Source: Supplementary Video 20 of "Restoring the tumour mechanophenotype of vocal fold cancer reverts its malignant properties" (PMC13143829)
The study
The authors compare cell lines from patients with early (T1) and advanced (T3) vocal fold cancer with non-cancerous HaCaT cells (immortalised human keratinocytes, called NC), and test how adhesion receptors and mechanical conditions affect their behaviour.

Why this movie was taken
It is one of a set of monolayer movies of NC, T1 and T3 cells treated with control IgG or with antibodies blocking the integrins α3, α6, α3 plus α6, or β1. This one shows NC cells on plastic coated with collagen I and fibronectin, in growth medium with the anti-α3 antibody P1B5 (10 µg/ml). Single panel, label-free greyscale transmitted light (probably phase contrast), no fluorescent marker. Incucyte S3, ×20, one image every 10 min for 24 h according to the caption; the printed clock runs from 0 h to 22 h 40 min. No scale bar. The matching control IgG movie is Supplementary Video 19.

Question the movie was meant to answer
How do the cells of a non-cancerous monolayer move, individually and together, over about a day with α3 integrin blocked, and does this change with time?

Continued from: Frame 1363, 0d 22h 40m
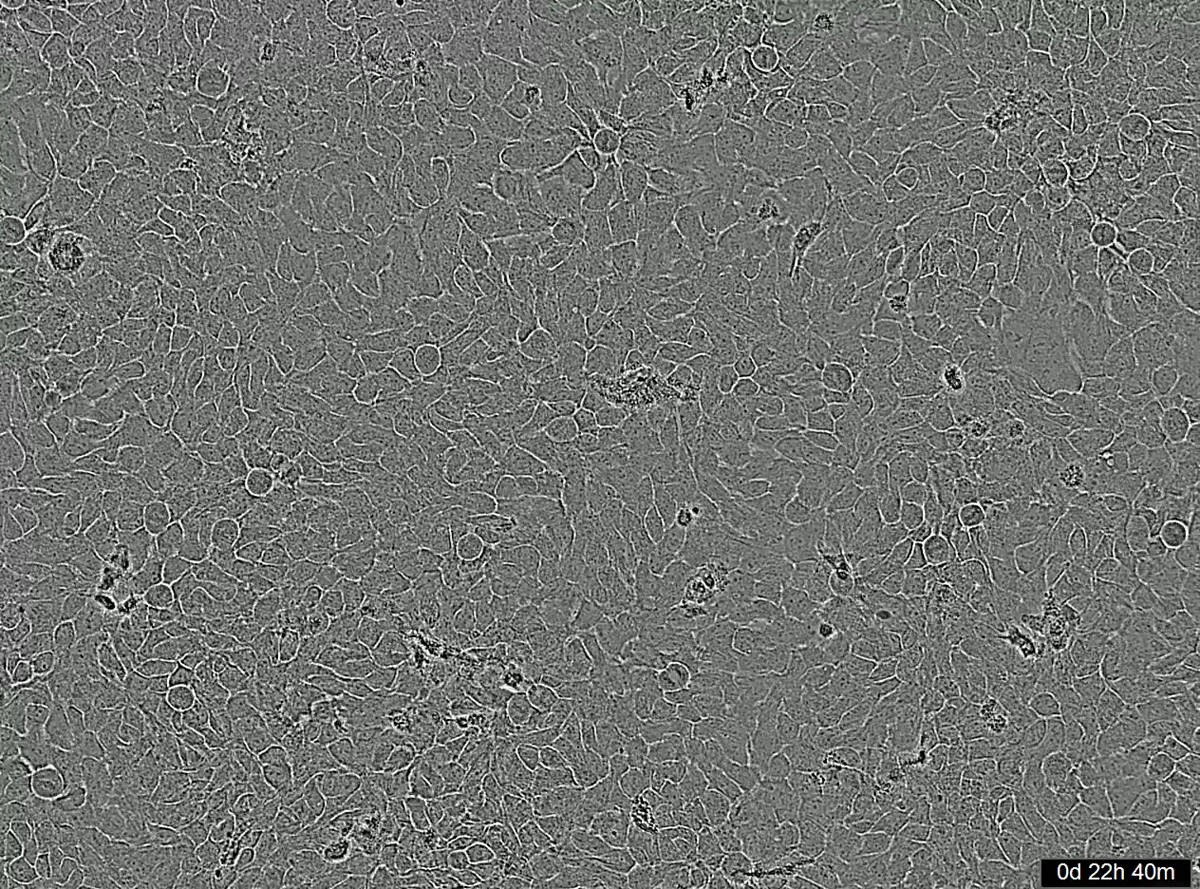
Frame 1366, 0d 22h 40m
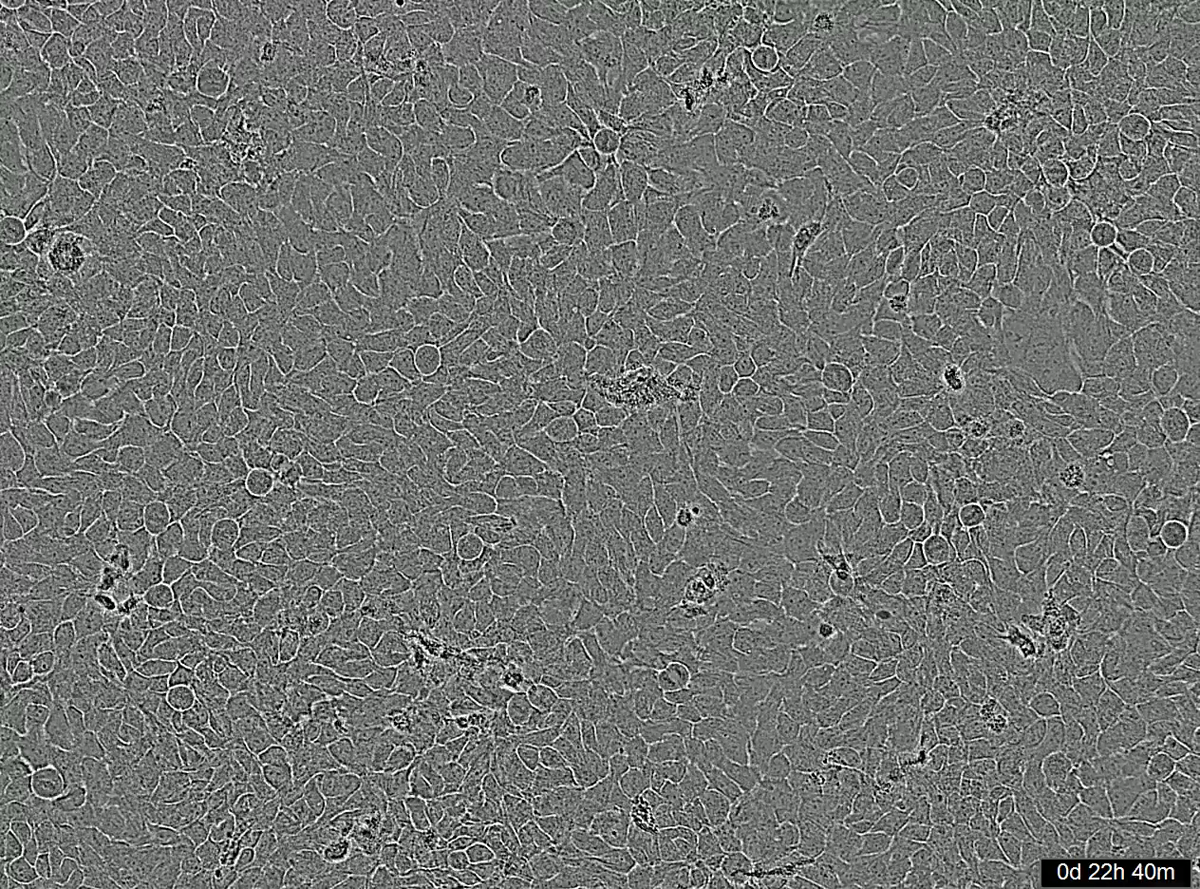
The keratinocytes show no change here, because the clock still reads 22 h 40 min and every rounded cell, junction and dead-cell cluster sits exactly where it was. This is the same moment held on screen, so the stillness says nothing about jamming or arrest.

The held view does show the state the sheet reached with α3 blocked: it is closed, with scattered rounded cells still joined to their neighbours by taut, radiating edges, and dead-cell clusters with no bare substrate around them. Cell–cell junctions and the remaining matrix receptors, probably α2β1, α5β1 and α6β4, would be enough to explain this if the antibody stayed active. In other keratinocytes, an α3 antibody alone only partly blocks spreading on deposited laminin-332 matrix, whereas adding an α6 antibody almost abolishes it (PMC3341393), which fits α6β4 sharing the load. The rate of cell death was not compared with the IgG movie, so it cannot be tied to P1B5.

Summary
HaCaT keratinocytes form an adhesive sheet in which junctions transmit pulling forces while integrins grip the matrix. With α3 blocked, the sheet stays joined from 0 h to 22 h 40 min, so retained junctions and other receptors, probably α2β1, α5β1 and α6β4, appear to suffice. Cells divide throughout: they round up, sometimes baring nearby substrate, and daughters often re-spread within 10 to 20 min. The upper-left gap opens between two dividing neighbours by about 2 h 20 min and nearly closes by 4 h, while others last for hours and close by about 10 h. Cells also die, notably a very large central cell that blebs at 4 h 10 min after about an hour rounded, probably by apoptosis from a stalled mitosis. Its fragments remain near the same place to the end, and neighbours stay packed around them and other dead cells. Most regions drift right together by very roughly half a cell width before 3 h; after that, motion is mainly local rearrangement. The cells look smaller and more tightly packed at the end, but density was not measured.

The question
This movie answers it largely. Individually, cells round up, divide, re-spread and exchange neighbours; collectively, they stay connected but flow little, with a net drift of about one cell width over the day, most of it in the first few hours. A step of the whole field at 11 h 50 min to 12 h 10 min also occurs in the IgG well and is a plate shift. Behaviour changes with time: local speed falls by about 40%, from roughly a quarter to a seventh of a cell width per hour.

The matching IgG sheet behaves differently at first. It moves as one, by about seven to eight cell widths in total and mostly before 10 h, with local speed starting about 70% higher. It then slows to nearly the same speed. Slowing is therefore not specific to P1B5; loss of the early coherent flow could be, and is also seen with α3 plus α6 or β1 blocked, while the α6-only sheet flows to an intermediate extent. This is one field per condition, and starting density, medium change and replicate variation are not controlled here.

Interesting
Very large cells meet different fates. One blebs and dies while rounded (4 h 10 min), one splits into three bodies that re-spread (3 h 40 min), and two split into two (6 h 10 min and 9 h 40 min). They may be polyploid, with extra centrosomes making some divisions multipolar. In other keratinocytes made tetraploid, loss of p53 function raises multipolar mitosis (PMC3208627). Confidence is high for three bodies, low for ploidy. Test with a histone reporter, centrosome staining and a caspase dye, in IgG too.

The IgG sheet's early flow resembles the sheet-wide displacement that quiescent keratinocyte monolayers make when serum is restored (PMC9371707). If a medium change starts it, α3 grip on laminin-332 might be needed to turn that cue into shared steering. Confidence is low. Test by tracking replicate fields after a medium change, with α3 knockdown and laminin-332 coating.

Rounded cells appear in local groups, near 4 h 50 min and 14 h 40 min. This could reflect related cell cycles, stretch-triggered division or chance; confidence is low to moderate. Test with FUCCI reporters, lineage tracking and spatial statistics.

Narrow, aligned cells in the lower left at 0 h give way to more polygonal packing by 22 h 40 min. The sheet may be relaxing earlier stress and approaching a more solid-like state, or these may be different cells after division. Confidence is moderate for the shape change, low for the cause. Test by segmenting cell shape and density, with traction or monolayer stress mapping on compliant gels.

